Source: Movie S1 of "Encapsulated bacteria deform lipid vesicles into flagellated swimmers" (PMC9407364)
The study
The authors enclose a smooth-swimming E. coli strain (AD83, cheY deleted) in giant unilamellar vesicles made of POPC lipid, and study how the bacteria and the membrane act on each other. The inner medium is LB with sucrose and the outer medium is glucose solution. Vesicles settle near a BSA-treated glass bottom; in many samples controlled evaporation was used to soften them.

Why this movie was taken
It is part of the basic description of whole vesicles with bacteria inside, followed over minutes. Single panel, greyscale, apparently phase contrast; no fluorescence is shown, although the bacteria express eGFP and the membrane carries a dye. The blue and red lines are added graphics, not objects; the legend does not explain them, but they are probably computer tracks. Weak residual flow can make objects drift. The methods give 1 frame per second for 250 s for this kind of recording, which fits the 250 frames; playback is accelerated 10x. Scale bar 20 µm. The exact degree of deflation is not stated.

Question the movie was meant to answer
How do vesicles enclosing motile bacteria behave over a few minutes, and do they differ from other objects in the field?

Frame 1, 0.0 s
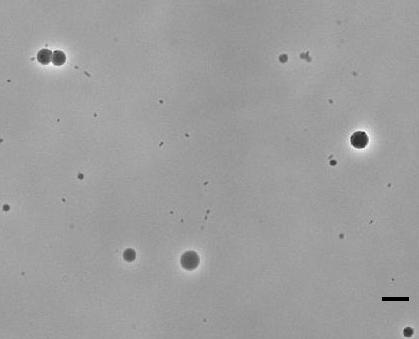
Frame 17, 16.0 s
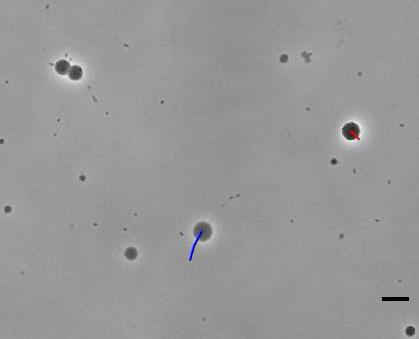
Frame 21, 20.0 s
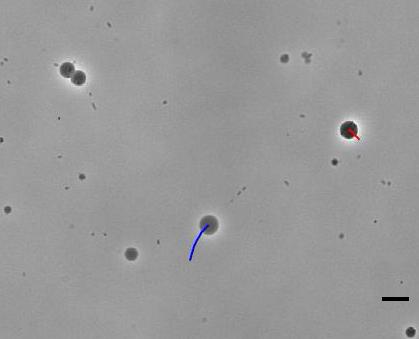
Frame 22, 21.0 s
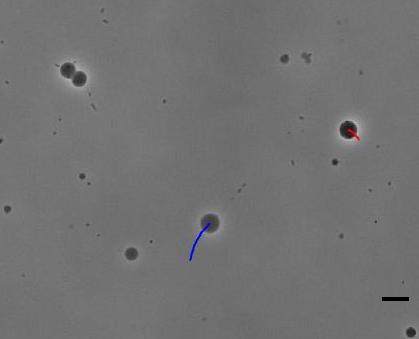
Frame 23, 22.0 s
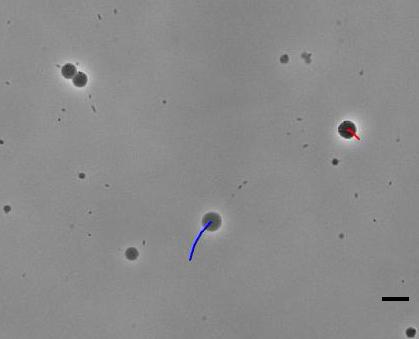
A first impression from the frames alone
Whole vesicles are towed for minutes by bacteria held at a fixed distance ahead, probably inside a thin membrane tube. Seen: only the three objects with bodies in line ahead travel persistently (about 1.3-1.7, 0.55 and 0.8-1.5 µm/s). The bodies keep their distance and turn with each path. A faint dark thread joins the pale vesicle to its row at 42-49 s. Bystanders drift only about 0.06 µm/s. Established: a swimmer inside a closed sphere should transmit little net force outward. Inference: a tube wrapped tightly round cell and flagella lets helical motion push on the outside fluid, so tube plus cell acts as a flagellum for the whole vesicle. The background does not predict this.

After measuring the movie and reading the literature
Vesicles swim behind bacteria in membrane tubes
Three of three travelling objects in this movie move for minutes behind bacteria held a fixed distance in front of them, and this is what the source paper reports: bacteria from inside a vesicle push out thin membrane tubes that act like its propellers.

The first reader saw whole vesicles travelling for minutes behind small bodies, and guessed that bacteria in a membrane tube act as a flagellum. The observation holds for 3 of 3 moving objects. The mechanism cannot be tested in this movie, which has no membrane channel, but it is the headline of the source paper and its other data support it.

The pale vesicle travels at 1.49 ± 0.12 µm/s, the mottled one at 0.55 ± 0.05 and the touching pair at 0.94 ± 0.16. Passive particles, and a small vesicle before it is touched, drift rightwards at 0.04-0.06 µm/s. Drift cannot carry two vesicles round nearly 390° turns. The small vesicle later moves faster only around contact with the pale one, which shoves it aside.

A box ahead of each mover holds a dark body in 249/250, 247/250 and 208/208 usable frames; turned boxes do so in a small fraction. Mean distances are about 35, 34 and 28 µm. A thin dark thread runs to the bodies for the pale and mottled vesicles, and is missing in the usable control directions. For the pair none was detected, because the bright halo spoils the test.

Other movies add the missing channel. S2 and S4 show dyed membrane around the cells and a helical tube behind them, and S3 a thicker tube bent into a helix. In S5, one vesicle moves about 37 µm towards its leading cells against the local drift; a second, with cells close by, shows no clear motion. So motion repeats in 1 of 2 clips, and cells ahead do not guarantee it.

Outside cells pulling a tether would look the same here. The supplement reports that outside bacteria neither made tubes nor moved empty vesicles, and that dead enclosed cells never entered tubes. I put the tube-propeller explanation at about 96%.

The paper reports it fully: motion is always tube-first at about 1 µm/s and vesicles without tubes stay put. Fig. 2A appears to plot this same pale vesicle, Fig. 3D draws the mechanism, and Fig. S7 repeats the tubes in other media. The nearest other paper I opened attached E. coli outside giant vesicles and attributed their motion to Brownian movement.

Nothing of substance is left as new. The finding is true but already the paper's main result, so it scores low.

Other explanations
Outside bacteria pulling a tether (2-3%): fits this movie alone. Against: empty vesicles exposed to outside motile cells gave no tubes and no motion (SI text), and dye surrounds tube cells in S2 and S4.
Drift or flow (<1%): bystanders drift at about 0.05 µm/s in one direction while pale and mottled complete circles.
Pushing by lumen cells without tubes (<1%): the paper states that vesicles with bacteria but no protrusions stay static; not tested here.
Chance alignment of free cells: rejected by the turned-box control.

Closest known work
PMC9407364 (opened, the source): same movie, observation and mechanism; nothing of substance is left as new. PMC4932553 (passages opened): E. coli attached to the OUTSIDE of liposomes carry small and large ones, but for giant ones the authors attribute the motion to Brownian movement; differs in side and mechanism. PMC6956199 (abstract only): review of self-propelled artificial cells. The B. subtilis and Janus-particle vesicle studies (refs 14, 15) are known only through the source: tubes and deformation, no net motion; not opened.

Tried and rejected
Drift: measured on five passive objects, too small and one-directional. Chance bodies: turned-box control. Halo or compression as the thread: no dip in control directions for pale and mottled; for the pair the halo defeats the test. Repeated frames: none. The first distance count had a loose threshold and no control; redone in a check. Slowing on contact: pale falls from about 1.45 to 1.33-1.39 µm/s, but was already slowing and stayed at 1.37 afterwards, so no claim. Third faint spot in the pale row (caption says two bacteria): out-of-focus cell or tube bulge, not resolved. S5 clip 2 went against a general rule that cells ahead mean clear motion.

